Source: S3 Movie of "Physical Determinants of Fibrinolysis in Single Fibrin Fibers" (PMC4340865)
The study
The authors polymerize purified human fibrinogen with human thrombin on a coverslip patterned with transparent, non-extensible ridges (10 µm high, 20 µm apart), so that individual fibrin fibers hang between ridges. They then add the enzyme plasmin, which digests fibrin, and film single fibers to learn how they respond and which physical properties matter. There are no cells in the sample.

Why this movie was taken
It is one of three example movies of single fibers treated with different plasmin concentrations; here 1.0 U/mL. The fiber is labelled after polymerization with 20 nm red fluorescent beads, shown in grey, so brightness reports bound beads. Inverted epi-fluorescence microscope, 100x oil objective, single panel. The printed clock gives real time, 00:00 to 11:30 (read as min:s); playback is 6x. Scale bar 5 µm. The thrombin concentration for this fiber and the exact moment of plasmin addition relative to 00:00 are not stated.

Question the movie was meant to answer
Does the shape, length or continuity of a single suspended fibrin fiber change during exposure to plasmin, and if so how and when?

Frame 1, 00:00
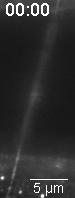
This is a single fibrin fiber hanging across the gap between two ridges, and at this moment it is intact. Thrombin built it by clipping fibrinopeptides from fibrinogen, so that the monomers joined half-staggered into protofibrils, which bundled sideways into an elastic, water-rich fiber. In a clot, many such fibers form the load-bearing scaffold, and plasmin removes it by cutting after lysines and arginines, notably in the flexible αC regions and the coiled-coil connectors. Here the ridges hold the ends at a fixed spacing, so the experiment asks whether those cuts sever the fiber, thin it, let it lengthen, or leave it unchanged.

The fiber runs unbroken and nearly straight from one ridge to the other, so it has little visible slack and is probably taut; in other work, fibrin fibers often carry tension from polymerization. It is sharp on the lower ridge but blurred over the gap, probably because that part lies out of focus or is moving slightly, so its apparent width does not give its diameter. A faint brighter spot near mid-span may be a bead cluster or a side strand. No digestion is evident, but because the time of plasmin addition is unknown, molecular cuts may already have begun.

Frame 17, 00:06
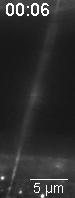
Over these six seconds the fiber holds: it stays continuous, nearly straight and in the same place between its two ridge anchors, with no bow, gap or loss of bead signal beyond frame-to-frame flicker. Any plasmin cuts made so far have therefore not released visible slack or severed the span. That does not show that plasmin is inactive, because a fiber contains many protofibrils in parallel, and the uncut ones can probably carry the load while scattered cleavages accumulate below what bead labelling can reveal.

The suspended part stays equally blurred without swinging sideways, which makes defocus a likelier cause than slow movement, although very fast jitter is not excluded. The faint mid-span spot also keeps its position, as expected for something attached to the fiber rather than a bead drifting past, but its identity remains uncertain.

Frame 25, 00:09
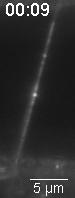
The fiber does not visibly respond to plasmin over these three seconds: it stays continuous and nearly straight, with no new slack, gap or local thinning. The span sharpens just as the lower ridge and its beads blur, between 00:07 and 00:08, so a focus shift onto the suspended fiber explains its brighter, narrower look, not bead binding or fiber compaction. This settles the earlier question in favour of defocus rather than jitter.

The mid-span spot now resolves into a compact bright point in the same place, most likely a bead cluster on the fibrin, and a fainter one lies toward the upper ridge. Fixed to the fiber, these can serve as landmarks: if digestion lengthens one segment, their spacing or alignment should change. Because the span and the lower ridge focus at different depths, the fiber must slope or sag vertically, so my earlier inference of tautness holds only within the image plane.

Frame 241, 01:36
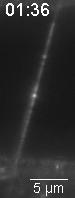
The fiber still spans the gap without breaking, thinning or bowing sideways after nearly a minute and a half more, so any plasmin cuts have not yet lengthened it enough to produce visible slack in the image plane. Enough uncut protofibrils probably remain in parallel to carry the load.

The two bead landmarks do creep gradually toward the lower ridge, by only about 0.1 µm, while a bead on that ridge stays put and the landmarks keep nearly the same spacing. If this is real, the segment between them moved as a unit, as it would if cuts softened the fibrin nearer the upper ridge and the remaining tension drew the fiber the other way. The shift is close to the measurement limit, however, and a slight change in focus or in the fiber's vertical slope could also cause it, so I would not yet call it lysis. The slight dimming could be bleaching and does not establish loss of fibrin.

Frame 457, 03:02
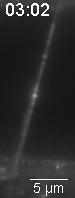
The fiber still holds against plasmin at about three minutes on the clock: it remains a single, nearly straight span between its ridge anchors, with no gap, side bow or local narrowing. The two bead landmarks keep their spacing, so the segment between them has not measurably stretched or recoiled. They shift sideways by well under 0.1 µm, but the bead on the lower ridge shifts with them, so this is stage drift.

The earlier creep toward the lower ridge has not continued, which weakens my suggestion that cuts were softening the fibrin near the upper ridge. Cleavage may still be accumulating inside the fiber, with enough intact protofibrils left to hold its length, but nothing here shows it directly. The fiber and its mid-span bead cluster dim slowly and without a step; bleaching or slight defocus probably explains this better than fibrin loss, since the outline does not erode at any one site.

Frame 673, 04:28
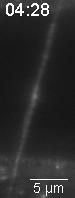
The fiber begins to shake before it visibly bows, which suggests that its tension is falling even though nothing has parted. Its sideways movement from one second to the next is below 0.01 µm at first, passes that after about 03:30, and reaches roughly 0.03 µm by 04:20–04:28. The landmarks and the lower half move together while the ridge bead stays steady, so this is the fiber's own motion. Plasmin cuts probably let thermal agitation or flow push it more easily, although no lasting sideways bow, notch or fray appears and enough protofibrils still keep it continuous.

The bead landmarks dim and broaden gradually, while the beads and fiber on the lower ridge become clearer. Focus drift back toward the ridge explains both changes better than fibrin loss or bead release, so defocus now seems a larger part of the dimming than I allowed. A slight vertical sag from early lengthening could add to the blur, but sag alone would not sharpen the anchored part.

Both landmarks also shift by less than 0.1 µm toward the lower ridge at nearly constant spacing. On a sloping fiber, refocusing could produce this too, so measurable lengthening is still not shown.

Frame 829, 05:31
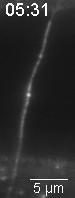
The fiber now shows its first clear bow in response to plasmin: it goes slack and bends sideways while remaining unbroken. Its shaking grows further, bends appear by about 04:45, and the sideways shift then builds in uneven swings, the last of which ends at 05:31. By then the mid-span bead cluster has moved about 0.8 µm and the upper landmark about 0.6 µm, while the bead on the lower ridge has not moved, ruling out stage drift. Because the ridges fix the ends, this path requires roughly half a percent of extra length in the image plane. Lost tension alone would leave a straight fiber, so its unloaded length must now exceed the gap, probably because cuts have loosened links between protofibrils without parting it.

The landmarks stay about 5.3 µm apart within error, so the segment between them has not measurably stretched, and the slack probably came from elsewhere along the fiber. Opposite bends near the two landmarks suggest uneven loosening, though flow or a vertical sag swinging sideways could contribute.

The whole span sharpens beyond its earlier best, while beads by the lower ridge sharpen only slowly. The fiber itself has therefore probably shifted in depth into the focal plane, and its recovered brightness shows that the earlier dimming was defocus rather than lost fibrin.

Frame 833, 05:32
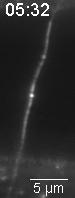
The fiber has lost enough tension to change shape freely. Within one second, its middle swings back about 0.4 µm toward the straight line between the anchors, while the ridge bead stays fixed. The mid-span cluster undoes roughly half its earlier displacement, and the upper landmark returns to within about 0.1 µm of its original place on that line. The stretch nearest the upper ridge returns less, so the bend near the upper landmark sharpens as the mid-span bow flattens. The landmarks are still about 5.3 µm apart, so existing slack has probably been redistributed rather than added. A reversal this fast is more likely the loosened fiber moving with thermal agitation or flow than new shortening or a cut.

The fiber stays continuous, with no gap or fraying, so uncut protofibrils still bridge it. The cluster brightens, probably by swinging closer to focus, so the motion may be partly vertical, and vertical sag could hide more slack than the in-plane bends show.

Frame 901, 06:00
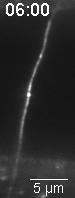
The slackened fiber keeps wandering without being cut. Both bead landmarks swing together, reversing many times by roughly 0.2–0.4 µm. One swing at 05:54 brings the upper landmark back almost to its original place, but by 06:00 both lie about 0.4 µm farther to the bowed side than at 05:32. The mid-span bow has therefore largely returned, while the ridge bead has not moved. This back-and-forth supports a low-tension fiber pushed about by thermal agitation or flow rather than steady progress of lysis.

The landmarks remain about 5.3 µm apart, and the in-plane path still needs only about half a percent of extra length. Plasmin has therefore added little measurable slack since 05:32, although cuts may be accumulating unseen. The span sharpens and its bead coating looks continuous, with no notch or fray. Because the ridge bead looks about as sharp as before, the fiber has probably moved vertically into focus or blurs less from motion, rather than gaining beads or compacting.

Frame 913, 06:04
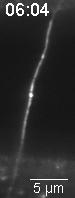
The loosened fiber swings back toward the straight line between its anchors without parting. For about two to three seconds both bead landmarks barely move. Most of the roughly 0.3 µm shift comes in the last second, while the ridge bead stays fixed. This roughly halves the mid-span bow and brings the upper landmark close to that line, with a bend persisting there.

The landmarks move together and remain about 5.3 µm apart, so the segment between them has neither stretched nor recoiled measurably. As at 05:32, a quick swing after a pause suggests low tension letting thermal agitation or flow carry existing slack between shapes, probably partly in depth, rather than a new cut or restored tension. A sudden small yield elsewhere along the fiber cannot be excluded. The fiber dims briefly and recovers, so it has not lost its beads, and no notch marks a site of severing; enough protofibrils still bridge the gap.

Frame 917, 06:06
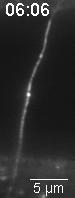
The slack fiber swings back out again and stays in one piece. Within two seconds the mid-span bead cluster moves about 0.35 µm and the upper landmark about 0.25 µm toward the bowed side, while the ridge bead stays put. This undoes the swing seen at 06:04 and leaves the upper landmark about 0.5 µm from the straight line between the anchors. The span between the ridges shifts the same way, most near its middle and less toward its ends, as expected for a low-tension strand still held at both ends.

The landmarks remain about 5.3 µm apart, and the in-plane path still needs only about half a percent of extra length, so no new lengthening is measurable. This prompt reversal weakens the idea of a local yield at 06:04, since a yield should not undo itself; thermal agitation or flow moving existing slack fits better. The slight dimming comes without a notch or fray, so it probably reflects focus rather than lost fibrin, and uncut protofibrils still bridge the gap.

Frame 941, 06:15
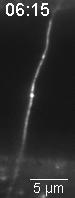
The slack fiber still shifts between shapes without parting. The mid-span bead cluster moves about 0.15 µm toward the line between the anchors, drifts partly back, dips and recovers around 06:12–06:13, then swings in by about 0.35 µm in the last two seconds, while the ridge bead stays fixed. By 06:15 much of the mid-span bow is gone, the lower half lies almost on its original line and the upper landmark is within about 0.2 µm of it. This uneven, reversing motion fits thermal agitation or flow acting on a low-tension fiber better than progressive lysis.

The landmarks remain about 5.3 µm apart, and the in-plane bends still need only about half a percent of extra length, so no new lengthening shows. The stretch nearest the upper ridge stays about 0.4 µm out, so a bend persists just above the upper landmark and tightens as the middle straightens. Cuts may have made the fibrin more flexible there, although the fiber could simply be storing slack at that site.

The bead coating stays continuous, so enough uncut protofibrils probably still connect the two ends; a faint dark line beside the bright cluster does not widen and is probably an image-processing edge, not a cut.

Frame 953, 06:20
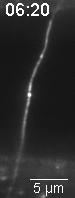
The slack fiber swings back toward its bowed side and remains in one piece. The bead landmarks move out within the first second or so, partly return by 06:18, then move out again. By 06:20 the mid-span cluster has shifted about 0.35 µm and the upper landmark about 0.25 µm, to about 0.4 µm from the straight line between the anchors, while the ridge bead stays put. This largely reverses the swing before 06:15, as expected if thermal agitation or flow is moving a low-tension strand.

The landmarks remain about 5.3 µm apart, and the fiber shows no clear gain in length, so continuing plasmin cleavage has not measurably added slack. The bend above the upper landmark travels with the fiber and does not clearly relax as the middle bows out again. That keeps a locally more flexible site possible, but does not establish one.

The dark line beside the cluster fades and reappears, including on its other side, which supports an image-processing edge over a cut. Uncut protofibrils probably still bridge the gap.

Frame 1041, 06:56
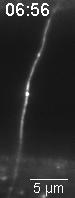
The slack fiber bows farther out without being cut. From 06:20 to about 06:53 its bead landmarks keep swinging out and back by 0.1–0.3 µm within a second or two, around a nearly constant average position. They then move out, and by 06:56 both lie about 0.35–0.5 µm beyond their 06:20 positions. The ridge bead hardly moves, so the fiber itself has shifted, and the repeated reversals still suit a low-tension strand driven by thermal agitation or flow.

The lower half joins this swing, the stretch nearest the upper ridge has also moved outward, and the bend above the upper landmark becomes shallower. That weakens my suggestion of a locally more flexible site: the bend probably stored slack that has now spread into a broader bow. The in-plane path now needs about 1% extra length, roughly twice as much as before. Continuing plasmin cuts probably supplied some of it, but turning a vertical sag sideways could contribute too.

The landmarks remain about 5.3 µm apart within error, so the segment between them has not clearly stretched. The bead coating shows no widening break, so uncut protofibrils probably still link the anchors.

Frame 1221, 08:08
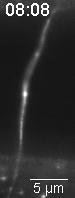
The fiber is bowing farther out and, between the two bead landmarks, out of the focal plane, which suggests that plasmin cuts are releasing more slack without severing it. By 08:08 both landmarks lie about 0.3 µm beyond their 06:56 positions, with the ridge bead fixed, and a bend sharpens just above the mid-span cluster. The in-plane path now needs roughly 1.5% extra length.

The segment above that bend blurs, partly recovers at 07:20, blurs most near 07:54–07:56 and recovers somewhat by 08:08. The strongest blur comes as the landmarks swing back about 0.25 µm toward the line between the anchors, and the blur lessens as they swing out again. Sideways and depth movements are therefore coupled, as if the same slack arc rocks between the two directions about its fixed ends. The lower half stays sharp, so this is local rather than a general focus change, and the recovery argues against swelling, splaying or permanent bead loss.

The landmarks stay about 5.3–5.5 µm apart in projection, but a bow in depth can hide extra length, so my earlier statements that this segment had not stretched hold only within the image plane. The sharper bend may mark locally softened fibrin, though slack gathering there is also possible. The faint segment remains continuous, so uncut protofibrils probably still bridge it.

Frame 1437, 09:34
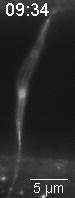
The fiber has visibly more slack and still has not parted: its middle bows first in depth and then sideways as well, probably because plasmin cuts are letting it lengthen. From 08:22 to 09:06 the blur spreads from the upper segment through the mid-span cluster into the lower half, while the fiber near its anchors and the ridge bead keep their focus, so this is local movement out of plane. The cluster broadens into a disc as wide as the fiber around it, so the faint double edges are defocus, not splayed protofibrils or swelling.

By 09:20 the cluster swings about 0.3 µm outward and partly refocuses, as if depth slack turned sideways. It swings partly in and out again, and at 09:34 it is about as far out as at 09:20 though blurred, which favours newly gained length over slack merely moving around. The in-plane path now needs roughly 2% extra, with more hidden in depth. The landmarks' apparent spacing, about 5.6 µm, is too blurred to prove stretching there. Surviving connections still bridge the gap.

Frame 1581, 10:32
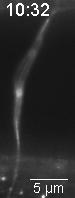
The fiber keeps gaining slack without being cut, bowing sideways little by little while its middle rocks in and out of the focal plane. The mid-span bead cluster swings out and refocuses near 09:40, then spreads into a broader, ring-like disc by about 10:13 as the blur reaches farther into the lower half. Averaged over its swings, the cluster drifts about 0.2 µm outward by then. By 10:32 it lies about 0.4 µm beyond its 09:34 position and has partly refocused, the upper landmark has moved about 0.3 µm, and the lower half has joined the bow. The ridge bead stays fixed, so the fiber itself is moving.

The in-plane path now needs roughly 3% extra length. Outward swings again come with sharper focus, so part of each is depth slack turned sideways. The average outward drift without a full return nevertheless favors real lengthening, probably as plasmin cuts loosen links between protofibrils. The landmarks stay about 5.6 µm apart in projection, so no single stretched segment is identified. The parallel lines in the blurred stretch resemble fraying but narrow on refocusing, so defocus explains them; uncut connections still bridge the gap.

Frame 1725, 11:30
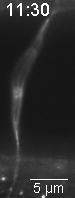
The fiber ends the movie longer and slacker but still uncut, so plasmin appears to have loosened it along its length faster than it severed it. The mid-span bead cluster drifts about 0.2 µm farther outward, mostly by 11:01, with the lower half following and the ridge bead fixed. The in-plane path now needs about 3–3.5% extra length, slightly more than at 10:32, and a bow in depth can hide more.

The cluster repeatedly blurs and refocuses, ending in a broad, mottled disc, so the slack middle keeps moving in depth. Its recovery at 11:01 and 11:20 argues that the paired lines below it are defocus rather than splayed protofibrils. Summed across its blurred width, the fiber's bead signal is no lower than near the start, so no loss of labelled material shows.

Scattered cuts probably loosened links between protofibrils, so that the unloaded fiber became longer than the gap, while enough connections survived to bridge it; in other work, sticky beads were suggested to help hold partly digested fibers together [PMC10081780]. Shaking grew from about 03:30 and bowing began near 04:45, after which the middle moved outward by about 0.3 µm per minute on average. Without a plasmin-free fiber here, some creep unrelated to digestion cannot be excluded.

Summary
Fibrin fibers are bundles of protofibrils that carry tension between attachments; plasmin cuts their molecules and the links between them. Because the ridges fix both ends here, a fiber that only lost tension would stay straight, and any bow means that its unloaded length has outgrown the gap. Until about 03:30 the fiber was straight and almost motionless; early changes in sharpness were focus. Its sideways shaking then grew, from below 0.01 µm to about 0.03 µm by 04:28 and about 0.1 µm by 05:30, as expected if tension was falling. Bends appeared by about 04:45, and the middle then moved outward by about 0.3 µm per minute on average, with swings superimposed. From about 07:20 it also bowed in depth, blurring as it swung in and sharpening as it swung out, like one slack arc rocking about its ends. By 11:30 the mid-span bead cluster lay about 2.2–2.3 µm from its starting position, and the in-plane path had gained roughly 3–3.5%. The fiber never parted and showed no loss of bead signal. Scattered cuts probably lengthened it while surviving protofibrils bridged the gap.

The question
The movie answers clearly that the fiber's shape changed and its continuity did not. It is straight at 03:02, bent at 06:04, bowed at 06:56 and strongly bowed and partly out of focus at 11:30, always bridging the gap. Length is answered partly. The persistent bow between fixed ends supports lengthening, but a hidden vertical sag turning sideways could account for some of it, and bowing in depth prevents a full measurement. The cause is not settled: plasmin is the likely agent, but there is no plasmin-free fiber here, and the unknown addition time leaves the true delay unknown. The study's example fibers at 0.6 and 6.0 U/mL also slackened without parting during their movies. Later severing is not excluded.

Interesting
1. Shaking rose nearly tenfold before a lasting bow appeared, and it also rose before the main bow in the two other example movies. Sideways fluctuation may therefore report falling tension earlier than shape does. I am confident of the motion but unsure whether heat or flow drives it. Faster imaging in a sealed, flow-free chamber, with a force sensor on the fiber and inhibited-plasmin controls, would test it.

2. Other work estimates that fibrin fibers are stretched about 23% beyond their unloaded length by built-in tension [PMC10081780]. If that held here, the unloaded fiber lengthened far more than the 3–3.5% visible as slack. Confidence is low; releasing one end before and after digestion would measure it, and three-dimensional tracking of many sparse beads would show where it lengthens.

3. The fiber may have survived partly because of its label. At some bead doses, labelled fibers often lengthen instead of being cleaved, and dense beads greatly reduce cleavage [PMC10081780]. Neither this movie nor its two companions has an unlabelled fiber, so imaging fibers without beads or over a range of bead doses is the key test.

